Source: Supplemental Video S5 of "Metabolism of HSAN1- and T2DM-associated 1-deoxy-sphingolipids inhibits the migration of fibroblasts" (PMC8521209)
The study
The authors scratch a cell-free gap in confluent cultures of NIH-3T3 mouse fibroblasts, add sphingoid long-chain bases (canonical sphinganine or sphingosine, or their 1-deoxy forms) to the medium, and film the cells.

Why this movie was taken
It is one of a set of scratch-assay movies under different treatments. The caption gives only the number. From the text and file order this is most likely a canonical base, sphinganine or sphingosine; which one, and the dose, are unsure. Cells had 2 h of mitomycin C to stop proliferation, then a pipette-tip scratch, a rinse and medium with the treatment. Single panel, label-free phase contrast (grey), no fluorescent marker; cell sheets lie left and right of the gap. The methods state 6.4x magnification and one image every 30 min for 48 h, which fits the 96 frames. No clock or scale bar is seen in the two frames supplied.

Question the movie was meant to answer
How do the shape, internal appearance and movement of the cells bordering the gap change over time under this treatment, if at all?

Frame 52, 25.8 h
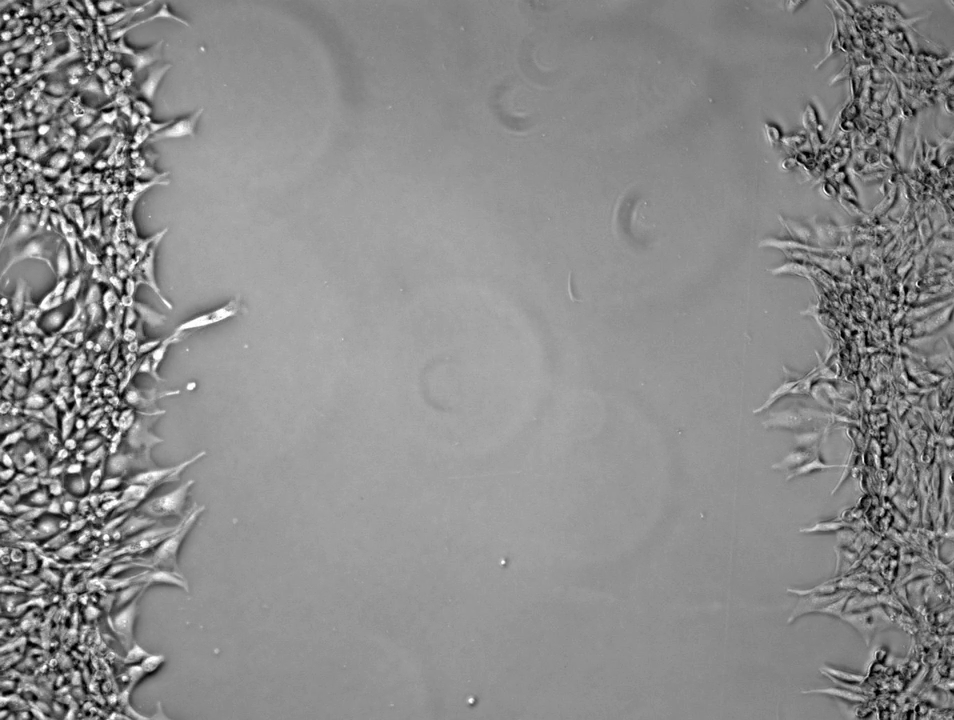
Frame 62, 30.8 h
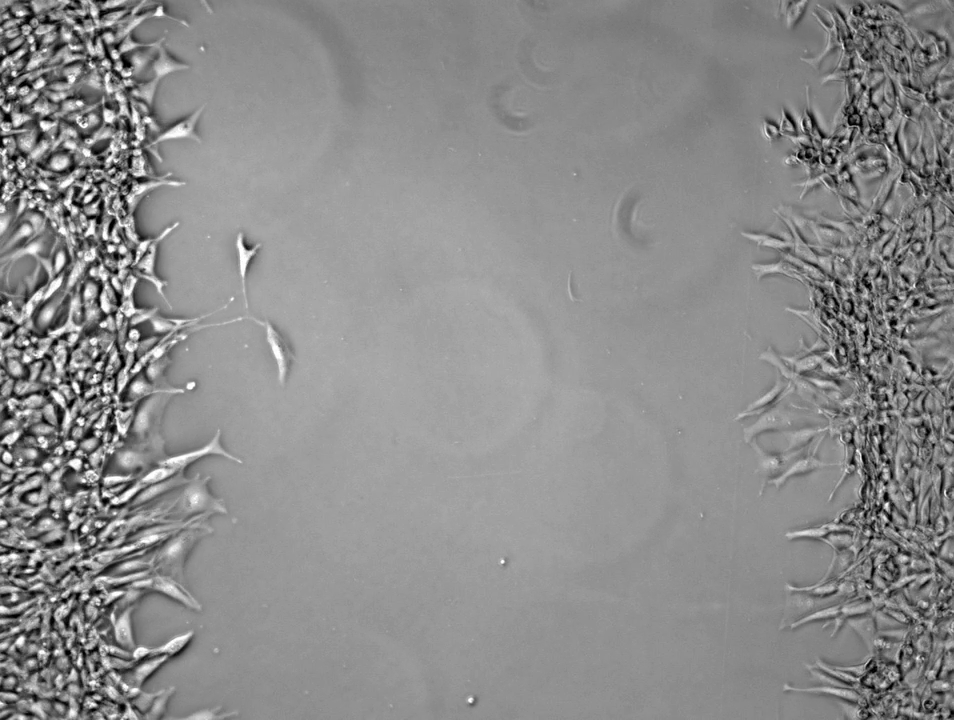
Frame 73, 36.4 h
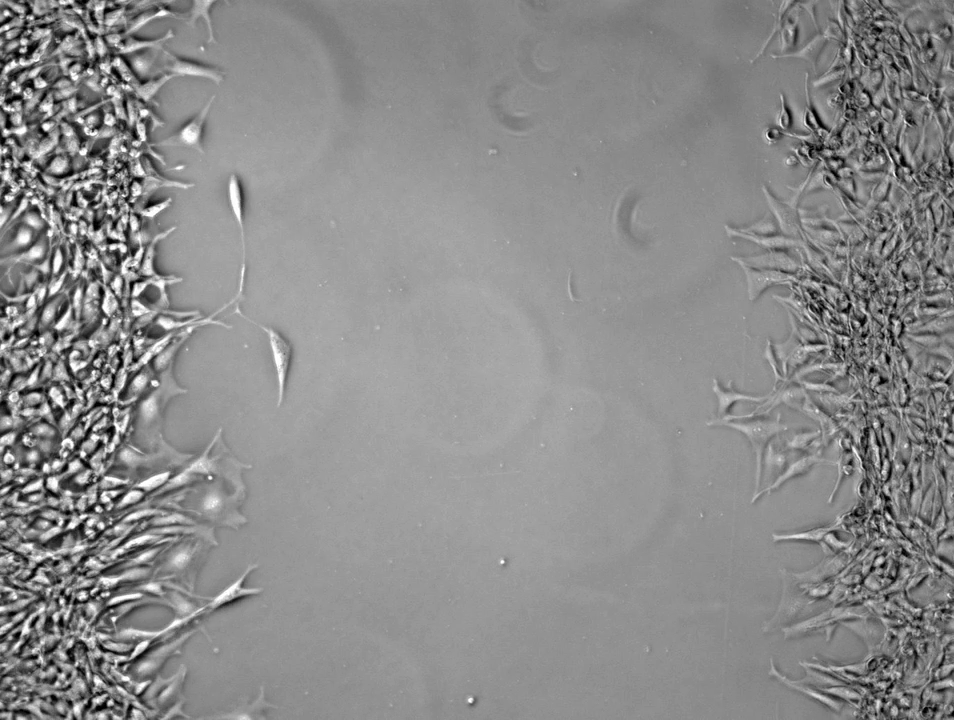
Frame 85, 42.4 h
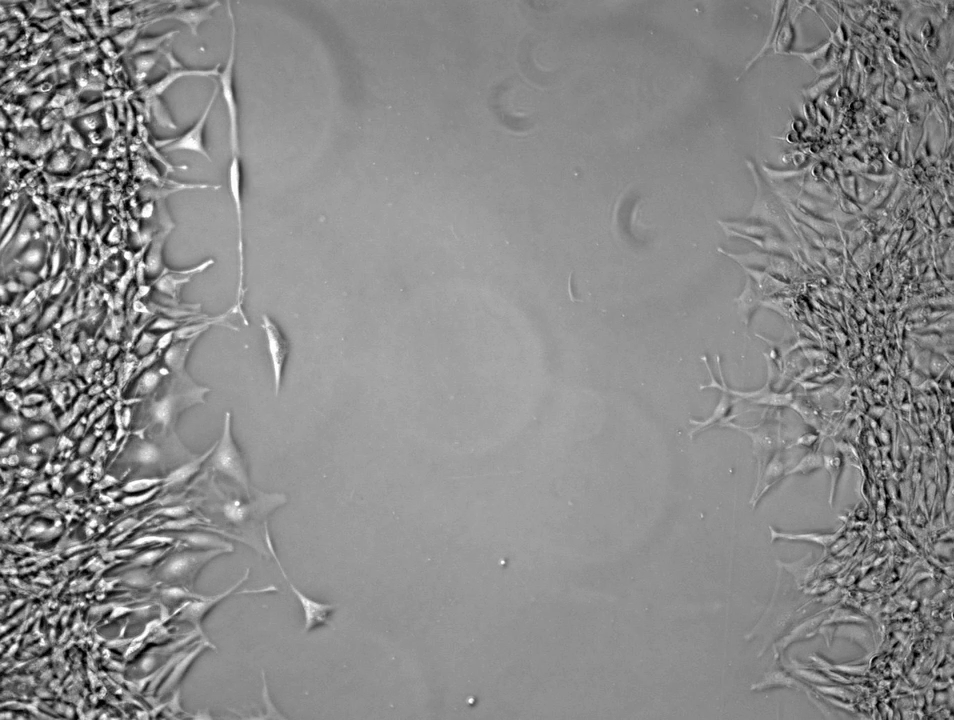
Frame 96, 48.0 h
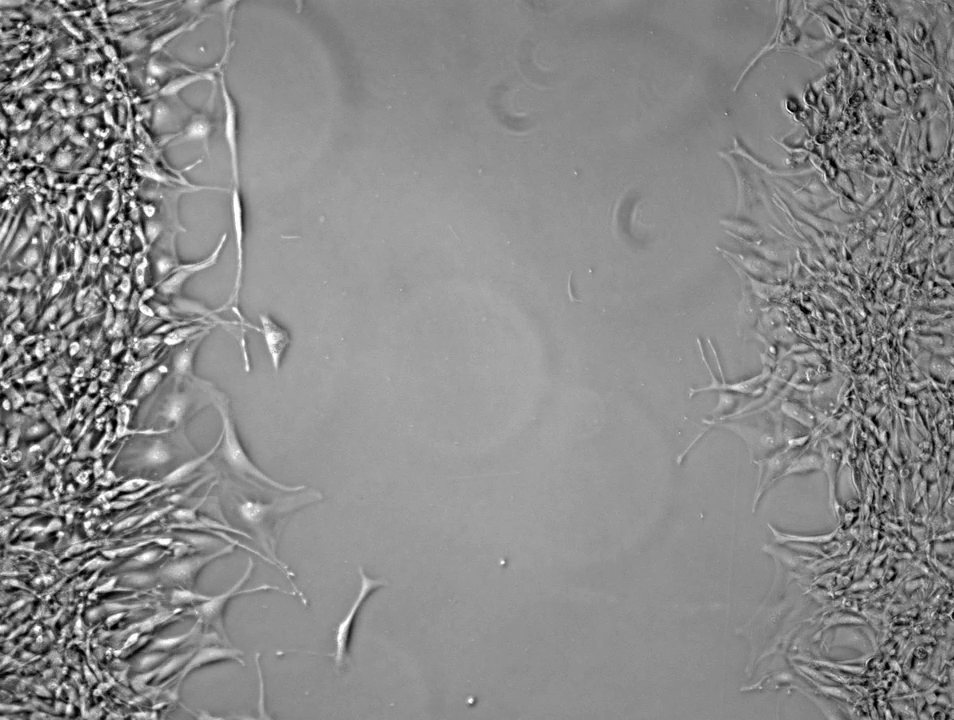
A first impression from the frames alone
A border fibroblast reaches an immobile particle, holds it for hours, then hauls it back onto itself. Seen: a bright particle stays at one place on the substrate from the start until 33.9 h. A thin straight process points at it by 25.8 h and touches it by about 28.8 h. Between 33.9 and 35.4 h a particle of the same look shifts toward the border by roughly a cell width. It then stays on or beside a flat border cell to 48 h, drifting only slowly. Established: fibroblasts carry attached particles rearward by actin retrograde flow and retracting processes. Inference: the process gripped the particle and pulled it free once traction exceeded its adhesion to the dish, a natural pulling assay. It would show that thin processes at this border bear load and do not merely probe. The notes do not mention it.

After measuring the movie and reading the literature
Spreading fibroblast probably sweeps a stuck particle back
In one event, a speck stuck to the dish for 34 hours did not move while a thin cell extension lay at or very near it, and was carried back toward the cells within about an hour after a flat cell edge had spread along that extension.

One event is described; no mechanism was tested. A bright particle in the gap near the left border stays fixed for 34 h, wandering no more against two dust specks than these do against each other (SD about 0.15 px). Between frames 68 and 70 (33.9-34.9 h) it travels 27 px toward the border, then slows to 1-5 px per half hour and stays with the border cells. Size and shape are conserved and no second free bright body lies nearby. The core observation is real.

The account of what moved it is not supported. A thin process grows toward the particle, but at 28.8 h is still 6 px short. It comes within 3-4 px only at about 30-32 h, where the phase halo hides whether they touch. Its tip then lies 3 px further back at 32.8-33.9 h and the particle does not follow. Meanwhile a flat lamella fills in along the process. In frame 69 the particle sits at the tip of this lamella; in frame 70 it lies 18 px behind a tip that is still out and later advances. This fits carriage over a lamella better than reeling in by a shortening process. Slowing further in agrees with the slowing of flow described in PMC5299216. Actin flow as the driver is inference.

Evidence against my reading: the contact of lamella and particle is not seen in frame 68; the process remnant vanishes in the very half hour in which the particle first moves, so a pull followed by regrowth is possible; and the behaviour does not generalise. Of six particles reached by cells that I followed (one here, five in other movies), two moved and one made a clean rearward run. The other mover, in mmc4, stays still beside thin edges and moves when flat cells arrive, but reverses repeatedly; two in mmc3, one in mmc2 and one in mmc4 stay put. They may be bound more firmly, which is untested.

The source paper does not report this in the passages or the four figures seen. The behaviour is known: 3T3-type fibroblasts carry edge-bound beads rearward, migrating cells clear attached beads unless bound too firmly, and macrophage filopodia hold stuck bacteria that only a lamellipodium removes. Load bearing by filopodia is also known. Left open is whether the process guided the lamella and whether two cells took part. Filming sparse attached beads every 10-20 s with labelled actin would decide.

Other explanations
1. Thin process grips, then hauls by retracting (first reader), about 18%. For: near-contact for about 2 h; the process remnant vanishes between frames 68 and 69 as the particle moves. Against: tip 3 px further back at frames 66-68 without particle movement; protrusion tip at x=182 in frame 70 with the particle 18 px behind. A retract-and-regrow cycle within 30 min is not excluded.
2. Filopodium guides the lamella, which does the lifting ('hook and shovel', PMC3791455): a special form of the best explanation (about 10 of its 70 points). The lamella is seen to spread along the process; cause is untested.
3. Particle detaches by itself and is then caught, or is swept by another cell edge, about 10%. Against: immobile for 34 h, then moves toward the cells over the protrusion. Not excluded at 30-min sampling.
4. Artefact (drift, spliced frame, swapped particle), about 2%. Against: dust fixed, size and shape conserved, no other free bright body nearby.

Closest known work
Nearest: PMC5299216 (opened by passages): beads placed at the lamellipodium edge of Swiss 3T3 fibroblasts move rearward at the speed of actin (46.1 +/- 23.3 nm/s against 51.2 +/- 32.9 for RFP-actin); inhibiting myosin II lowers this only slightly. Its introduction says objects bound near the edge are carried toward the nucleus and that flow slows in the lamellum. Same: 3T3-type fibroblast, rearward carriage. Differs: coated bead placed by trap, not a stuck particle.
PMC2195451 (opened): motile cells clear attached beads from a substrate; aldehyde-modified beads hold too firmly to be removed. It cites 'The phagokinetic tracks of 3T3 cells' (Albrecht-Buehler 1977, not opened). Differs: carpet of 340-nm beads.
PMC3791455 (opened): macrophage filopodia hold stuck bacteria without moving them; a lamellipodium removes them. It says fibroblast and macrophage filopodia have been reported to pull targets inward, which would favour rival 1. Differs: macrophage, bacterium, minutes.
PMC5691206 (opened): cells at the edge of spreading monolayers take up microparticles and clear the substrate.
PMC6689027 (opened): filopodia in HeLa cells pull attached coated beads, so load bearing by filopodia is already known.
PMC4167701 and PMC10937934: openings only.
LEFT AS NEW: only this one example with unknown debris, and the unproved order process, then lamella, then transport in a fibroblast.

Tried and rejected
Stage drift as cause (dust fixed; early shift common to all). Swapped particle (size and shape conserved, no other free candidate). The first automatic track after frame 72 jumped to cell nuclei and was discarded; a narrower gate was used. Gap values for frames 61-63 and the tip value for frame 69 are contaminated and not used. The 'lost' list of persistent specks mixes in cell features and stage drift in other movies, so montages were viewed instead. The two small dust specks here as extra test particles: both are met by cell parts only late (after about frame 80), where the automatic centroids are contaminated by the arriving cells (montage); not counted. Force or speed in physical units: not derived.

